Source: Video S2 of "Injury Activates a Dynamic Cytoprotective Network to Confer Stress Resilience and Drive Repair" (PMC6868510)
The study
The authors use live imaging and genetics in Drosophila embryos to study how epithelial tissue copes with stress around laser wounds. As a test of stress sensitivity, they aim a brief pulse of UVA (405 nm confocal laser) at one epithelial cell or a small group.

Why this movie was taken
It gives the baseline response, in epithelium that has not been wounded. Three separate recordings are shown side by side. Left (EcadGFP,nRFP): cell outlines green (E-cadherin-GFP), nuclei magenta (His2Av-mRFP). Centre (EcadGFP,srp>GFP +DHE): cell outlines green, srp>GFP also labels macrophages (hemocytes) green, and blue is DHE, a dye for reactive oxygen species. Right (ubiGMA +AnnV): GFP-Moesin green in epithelial cells, blue is Annexin V, a surface marker used for dying cells. Time-points are every 1 min; no clock is visible in the frames seen, and the time since the UVA pulse is not stated. Scale bar 5 µm. The targeted cells are not marked in the frames seen.

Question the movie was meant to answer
What, if anything, changes over time in the shape and position of UVA-targeted cells, and in their DHE and Annexin V signals?

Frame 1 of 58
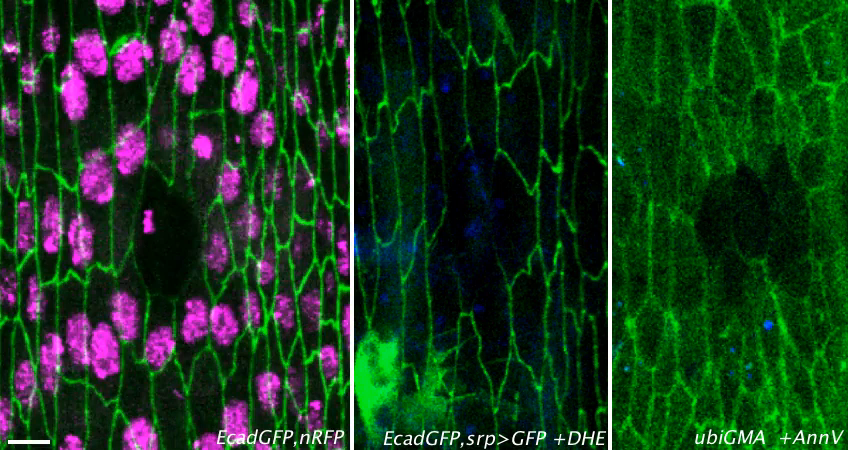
This is the embryonic epidermis of *Drosophila*, a single-layered sheet whose elongated cells are held together by E-cadherin at adherens junctions. The junctions couple each cell to its neighbours' actomyosin, so a failing cell can be squeezed out while the sheet stays sealed. Macrophages patrol beneath and clear dying cells. UVA is absorbed by cellular chromophores and can generate reactive oxygen species and damage DNA. The experiment asks whether unwounded cells withstand that dose or lose shape, accumulate oxidants (DHE) and expose phosphatidylserine (Annexin V).

The sheet is still continuous, with E-cadherin outlining intact, stretched cells and His2Av marking large oval nuclei in most of them. In the left recording, one cell-sized area has lost nearly all fluorescence and holds only a small, compact piece of chromatin. In the right, a broader patch lacks GFP-Moesin; faint borders divide it into an oval cell flanked by a dark cell on each side. The targeted cells probably lie in these areas, and bleaching by the pulse could explain the darkness, so it is not evidence of death. The chromatin might be a condensed nucleus or debris.

DHE is faint and scattered, and Annexin V marks only sparse puncta outside the dark patch, so neither yet singles out a dying cell. Two srp>GFP macrophages lie nearby in the centre recording, one large and rounded, the other spread with fine protrusions.

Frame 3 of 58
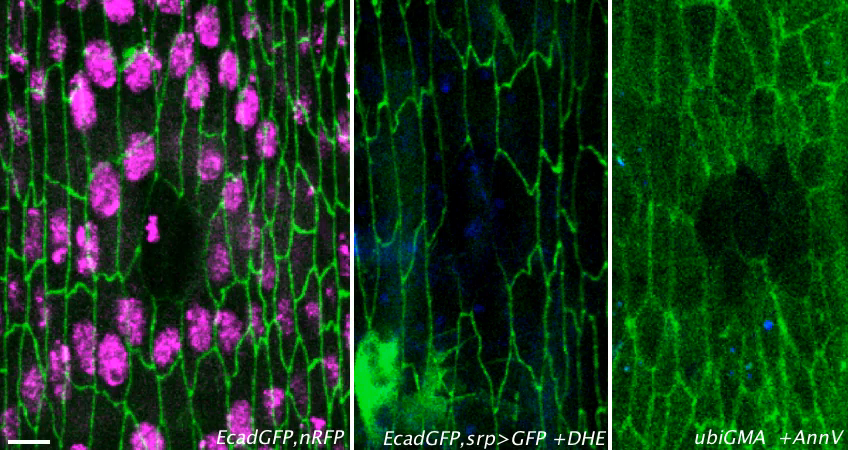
The sheet is holding steady: over about two minutes no cell rounds up, leaves its place or opens a gap. In the left recording, junctions and nuclei shift slightly together, which could be embryo movement or stage drift. The pale patch moves with them, and E-cadherin still joins its upper edge to the neighbours. Its outline shortens by only about 5%, too little to separate from the small distortion of the whole sheet, so nothing yet shows constriction or extrusion. Its compact, lobed chromatin persists and travels roughly with the sheet, so it is probably held in or just under this cell; neither further condensation nor fragmentation is evident.

One nucleus beside the patch goes from small and bright to a larger, fainter oval. It could be decondensing, but a change of focal plane would look the same.

The centre and right recordings show the same image in every frame, even at the macrophage's fine protrusions. They are being held still, so the flat DHE and Annexin V signals say nothing about whether those cells tolerated the UVA.

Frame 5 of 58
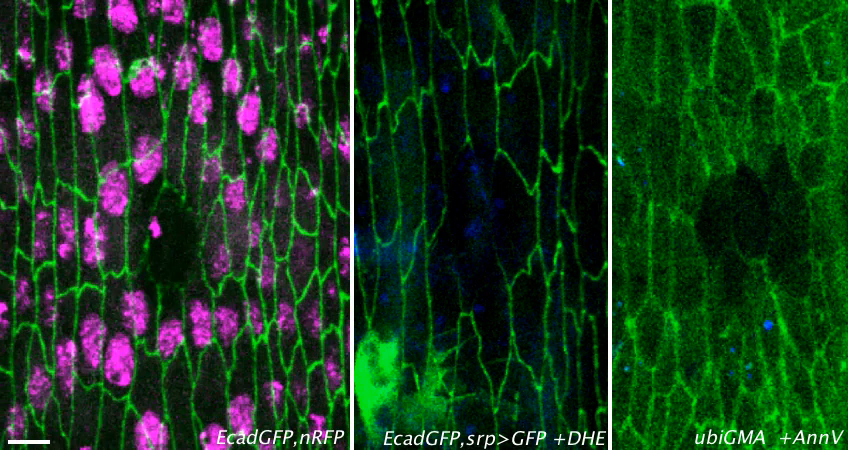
The cell with the lost fluorescence in the left recording is starting to contract and is drawing the surrounding sheet toward it. Its pale area loses roughly 15-20% of both its length and its width in two minutes, and its outline becomes rounder. Nuclei above it move down, those below move up most, and those on its left move closer, while those on its right barely shift. Rigid drift cannot explain this convergence. The whole field also compresses by about 3-4%, probably from embryo movement, so only the larger shrinkage at the cell itself counts as its own contraction.

E-cadherin now appears as faint puncta along part of this border, and no gap has opened, so the neighbours probably remain attached and are being pulled in. The cell could be shrinking through its own actomyosin, or the neighbours could be tightening around it; no myosin marker distinguishes these. Its chromatin also looks shorter and more compact, which fits condensation, though rotation or focus could do the same.

The centre and right recordings are still held on one image, so they cannot report on cell shape, macrophages, DHE or Annexin V here. Contraction is thus an early sign of damage, but death or extrusion is not yet shown.

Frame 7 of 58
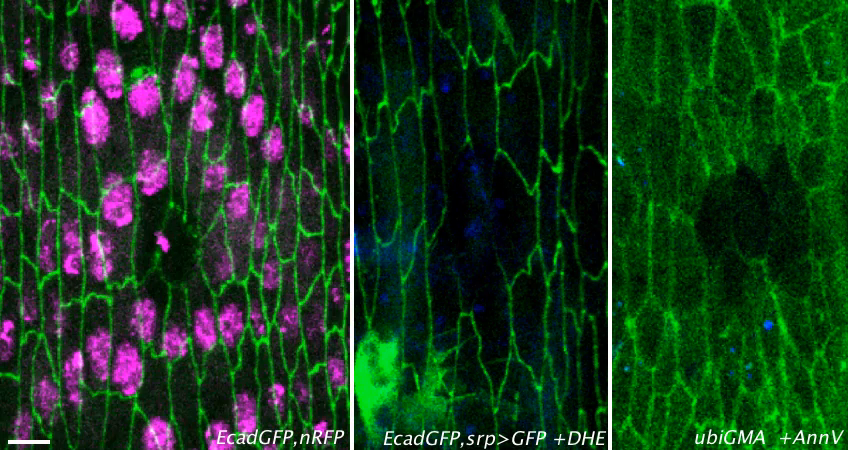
The UVA-damaged cell in the left recording keeps contracting at its junctional level, in both frames of this interval. Its pale outline shortens along the tissue's long axis and narrows, each by about a fifth, so it has lost roughly a third or more of its area in two minutes. The upper corner and left side move inward, and the nuclei above approach it beyond the slight downward shift of the whole sheet, while the nuclei below mostly follow that shift. The sheet is therefore being drawn in mainly from one end.

The neighbours stay attached. E-cadherin persists as puncta along the right border and a clearer line at the lower left, and junctions on the right slant into the border as if under tension. This would let the cell shrink without breaching the barrier, though pull from within and squeezing from outside remain indistinguishable.

The compact chromatin now lies at the cell's left edge, perhaps at another depth, and shows no clear further condensation. Extrusion is plausible but not yet visible. The other two recordings are still held, so they add nothing about DHE or Annexin V.

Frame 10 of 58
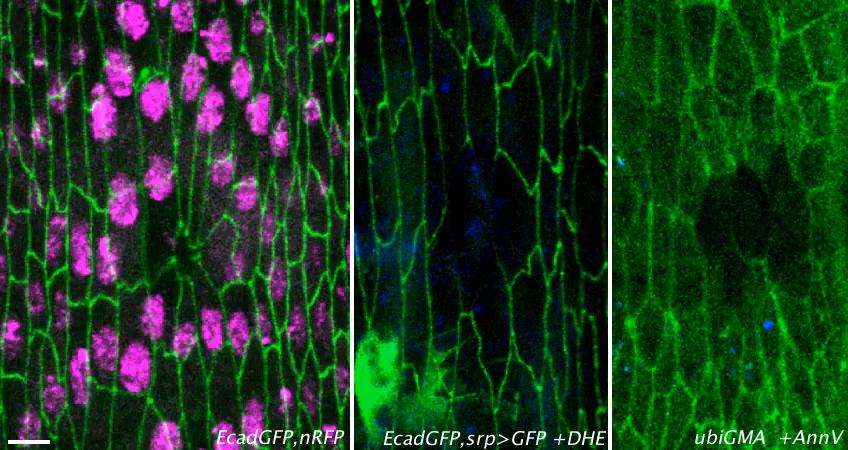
In the left recording, the UVA-damaged cell is collapsing at its junctional level and is now probably being extruded. Its open outline shrinks to a small knot over about three minutes, mostly in the first two, and the last minute mainly tightens it. Surrounding junctions converge on the knot like spokes, with E-cadherin concentrated at their inner ends. The neighbours therefore appear to stay attached and close over the lost area without a visible gap. Their junctions look drawn inward, but whether the cell pulls or its neighbours squeeze remains unresolved.

The compact chromatin fades stepwise to faint specks beside the knot. The cell body is probably leaving the imaged plane as its apex closes, likely basally, although the movie shows no depth; chromatin breakdown or bleaching could also contribute. This makes extrusion more likely than at the last note, but does not establish death.

The centre and right recordings again look static, so DHE and Annexin V cannot be linked to this collapse.

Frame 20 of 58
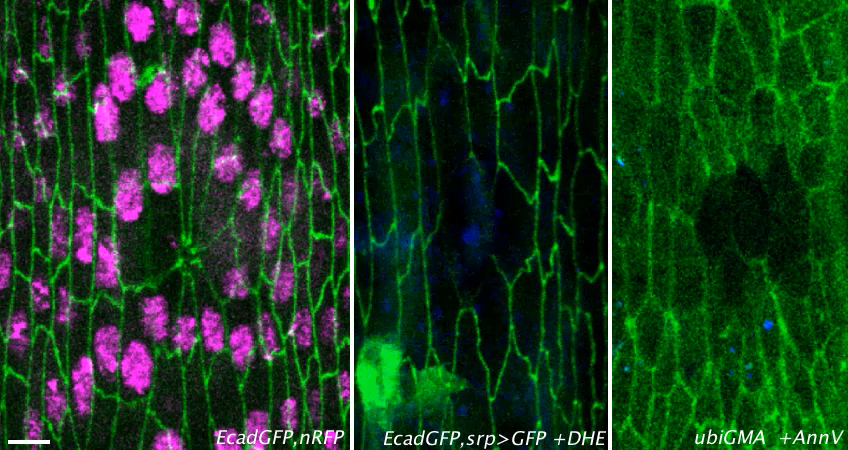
The UVA-damaged cell in the left recording has lost nearly all its junctional area. The knot tightens slightly further, then settles as a small rosette, with neighbours' E-cadherin-rich junctions meeting at its centre and no visible gap. This supports extrusion with the barrier kept sealed, although depth is still unseen. A chromatin speck remains beside the rosette.

In the centre recording, DHE is starting to rise inside the area where E-cadherin is faintest: over the first minute a compact core brightens by about half, while the rest of the tissue hardly changes. This is probably the targeted cell accumulating oxidants, as mitochondrial damage or UVA photochemistry could cause, but DHE does not reveal the source or prove death. The elongated haze around the core is less certain, because it brightens in the GFP signal as well and may be partly light-induced fluorescence. The spread macrophage has withdrawn most of its fine protrusions, without clearly migrating toward that cell.

The left recording is held just as the centre one begins to change, so the recordings play in sequence. The earlier stillness of DHE and Annexin V was therefore a held image, not stability; Annexin V remains uninformative.

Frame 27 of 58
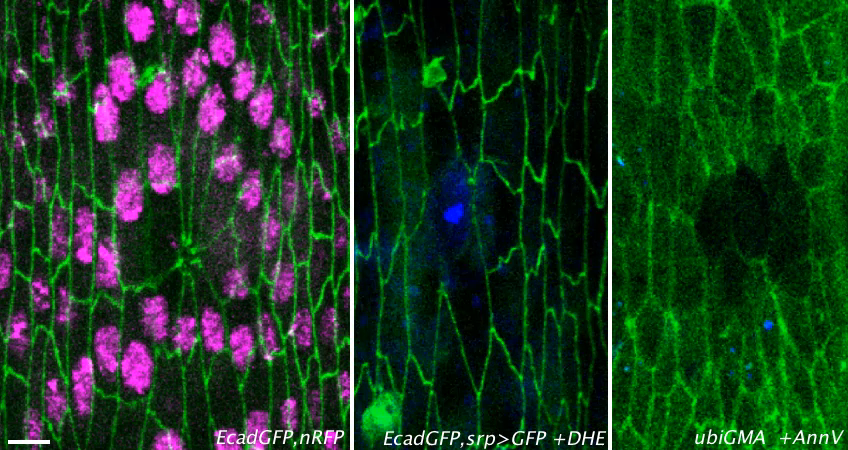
The targeted cell in the centre recording is accumulating oxidised DHE while the tissue below is drawn toward it. The signal rises mainly over the first three minutes as a small, bright core within an elongated haze. Part of the first step is shared by the whole tissue, which brightens about twofold in one frame and then fades, so that step overstates the speed. The core then reaches the top of the display range and stays there, so its apparent plateau does not show that oxidation has stopped. Oxidised DHE products bind DNA, so the core is probably the nucleus, possibly condensed, and the haze cytoplasm.

Below the cell, an arched E-cadherin junction is pulled into a sharp peak toward it within about two to three minutes, while the right-hand vertices mostly follow the sideways shift of the whole sheet. A bright E-cadherin punctum forms beside the core, where upper junctions come together. This is local contraction, like that in the left recording, and it overlaps with the DHE rise, so order and cause stay open.

The spread macrophage withdraws, the large one sinks from view but is still visible at the field's edge, and a small one appears above; none contacts the cell, so the shrinkage does not appear to need engulfment. The other recordings are held.

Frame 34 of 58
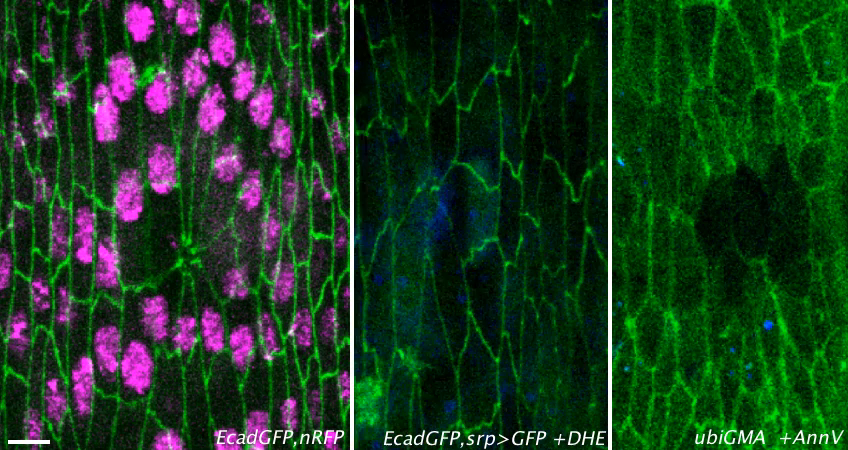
The targeted cell in the centre recording is losing its DHE signal as its neighbours close over it. The bright core dims and narrows mainly over the first four minutes, leaving a faint elongated streak, while DHE in the rest of the tissue barely changes. Dye loss or bleaching across the tissue therefore explains little of it. Oxidised DHE stays fluorescent when bound to DNA, so this fall need not mean oxidants were scavenged. More likely the nucleus is moving below the imaged plane, as the chromatin probably did in the left recording; focus drift could contribute.

The E-cadherin punctum beside the core grows into a cluster, and junctions from the left, above, the upper right and the lower right come to meet it. The peaked junction below rises until its distance to the cluster falls by about 40%, with a faint junction trailing between them. The right-hand vertices only follow the whole-sheet shift, so closure comes mainly from above, below and the left. This rosette-like convergence without a gap makes extrusion likely here too.

The small macrophage above fades to a faint patch. At the lower left, the large macrophage dims and brightens again, and another with fine protrusions appears, but none reaches the cell. The left and right recordings are held.

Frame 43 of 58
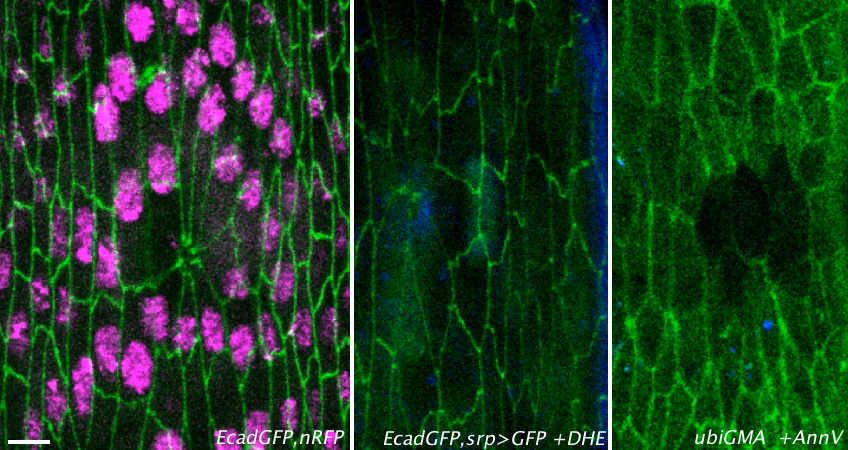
The contraction around the targeted cell in the centre recording is slowing, and most movement is now shared by the tissue. Over about five minutes, the DHE patch, the E-cadherin cluster beside it and the nearby junctions shift together. The peaked junction below still rises, but it gains much less on the cluster than before. Junctions from several sides already meet at the cluster, now a short row of bright puncta, so it resembles the rosette in the left recording; whether the cell's apex has fully closed is hard to tell in the rising background. No gap opens, so the barrier appears intact.

DHE persists as a weak, blurred patch of nearly constant brightness, which fits a nucleus below focus better than a cell clearing its oxidants. The paler haze to its right stays in place while the sheet slides past it, so it is not part of a moving cell. It is probably a mark left by the UVA on something that does not move with the epidermis, such as the overlying membrane. A band of DHE signal along the field's edge widens quickly, more likely from embryo movement or tilt than a spreading oxidant wave.

The lower macrophage spreads into a broad faint patch, then slips out of view without reaching the cell. The centre recording then freezes. The left and right ones are held, so Annexin V remains untested.

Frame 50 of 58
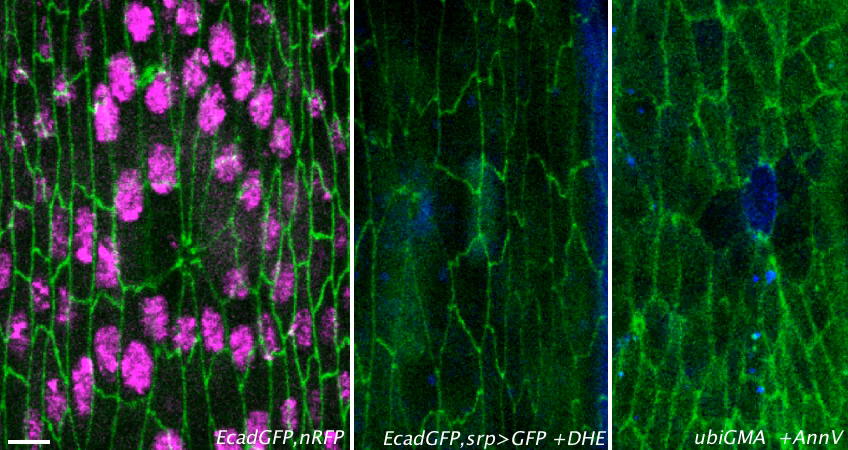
The targeted cell in the right recording is becoming Annexin V-positive, the first sign here that links UVA damage to cell death. Over about three minutes the signal goes from barely detectable to labelling the whole cell. Its steepest step coincides with a single-frame, roughly threefold rise of haze across the whole tissue, which is probably an imaging change; measured against that haze, the cell brightens more gradually. Annexin V binds phosphatidylserine, so the cell is either exposing this lipid on its surface, as apoptotic cells do, or has a leaky membrane that lets the probe in. A thin, beaded rim already outlines the cell more brightly than its middle, which leans toward surface binding. In other work, UV-irradiated cells of this epidermis gained Annexin V within 5 minutes (PMC7262594), a similar pace.

The cell also shortens into a compact oval, while GFP-Moesin, reporting F-actin, becomes brighter at its borders, especially the lower tip. This fits contraction as in the other recordings, with no visible gap.

The dark cells flanking the labelled one stay largely Annexin V-negative, so they were probably bleached or less damaged. The left and centre recordings are held.

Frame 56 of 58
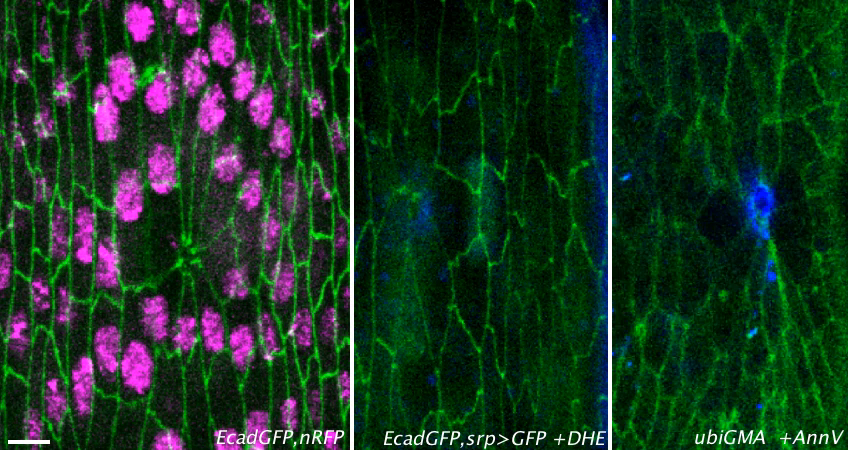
The dying cell in the right recording keeps collapsing while its Annexin V signal intensifies. Its labelled body shrinks by about 40%, mostly over the first three minutes, while the signal more than doubles against an unchanged tissue haze, so this rise belongs to the cell. The faint rim already present thickens from about the third minute into a bright ring and internal folds around a dimmer centre. This favours binding to phosphatidylserine on membrane over probe simply filling the cell, although a leaky cell with an unlabelled nucleus could look similar. Membrane packing into a smaller area probably adds to the brightness.

The neighbours' GFP-Moesin-lined borders below still converge on the remnant like spokes, and no gap is visible. Annexin V-positive specks below are drawn closer to its lower tip, as if carried by the converging tissue. This resembles the collapse in the left recording and makes extrusion likely here, though depth is unseen. In other work on this epidermis, a contractile actin ring in the neighbours extrudes UV-irradiated cells (PMC7262594); no distinct ring is resolved here. GFP-Moesin dims by about a quarter across the tissue, so bleaching or a focus shift is likelier than actin loss.

The dark cells on either side stay largely Annexin V-negative, and the left one keeps a broad outline, so the death response remains confined to one cell. The left and centre recordings are still held.

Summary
The embryonic epidermis appears to remove UVA-damaged cells without breaking the sheet. The three recordings play in sequence, each held still while another runs, so minutes count within each one and cells in different recordings cannot be aligned.

In the left recording, the targeted cell nearly holds its shape for about two minutes, contracts by 4–6 minutes and collapses to a knot by about 9. Its neighbours' E-cadherin junctions then form a rosette, and its chromatin fades to specks. In the centre recording, DHE rises over about three minutes in one cell (frames 20–27, where the core goes off scale) while the junction below is pulled into a peak, then dims mainly over four minutes. Junctions converge on an E-cadherin cluster beside it by frame 34, and contraction slows by frame 43 with full closure uncertain. In the right recording, Annexin V labels one cell over about three minutes (to frame 50). By frame 56 its labelled body has shrunk by about 40% further and is ringed by Annexin V, with GFP-Moesin-lined borders converging on it.

Attached neighbours probably let the barrier stay closed. Pulling by the cell and squeezing by neighbours cannot be separated here; in other work on this epidermis, an actin ring in the neighbours extrudes UV-irradiated cells (PMC7262594).

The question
The movie answers this partly. The shape change is clear: the targeted cell shrinks and loses nearly all its junctional area (frames 5, 7, 10, 20), with strong shrinkage in the right recording (frames 50, 56) and rosette-like convergence in the centre (frames 34, 43). Annexin V clearly rises in one shrinking cell (frames 50, 56), beyond a one-step brightening of the whole tissue, which supports death. DHE rises (frames 20, 27) and then fades locally (frame 34), probably because the nucleus leaves focus.

A change in position, meaning extrusion and probably basal, is inferred from chromatin and DHE loss, because no depth view is shown. The order of oxidant rise, contraction and Annexin V labelling is unknown. Targets are unmarked, and there is no unirradiated control.

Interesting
1. Only one of several darkened cells becomes Annexin V-positive and collapses. This could mean a sharp damage threshold, differing cell tolerance, or flanking cells that were merely bleached. The difference is clear, its cause uncertain. Test with graded UVA doses, single-cell targeting and longer imaging.

2. Contraction draws in neighbours unevenly. In the left recording, tissue at the two ends of the cell's long axis moves in more than tissue at its sides, first from below and then from above; in the centre, one junction below is pulled into a peak. Tissue tension or cell elongation may guide closure. I am moderately sure of the asymmetry, which remains after subtracting whole-sheet motion. Test with myosin imaging, junction ablation and myosin inhibition in either the target or its neighbours.

3. Macrophages withdraw protrusions or leave view, and none visibly contacts the DHE-positive cell. Contraction may therefore not need engulfment, with clearance following later. Confidence is low to moderate because contact could occur below focus. Test with depth-resolved imaging, macrophage ablation and loss of the engulfment receptor Draper.

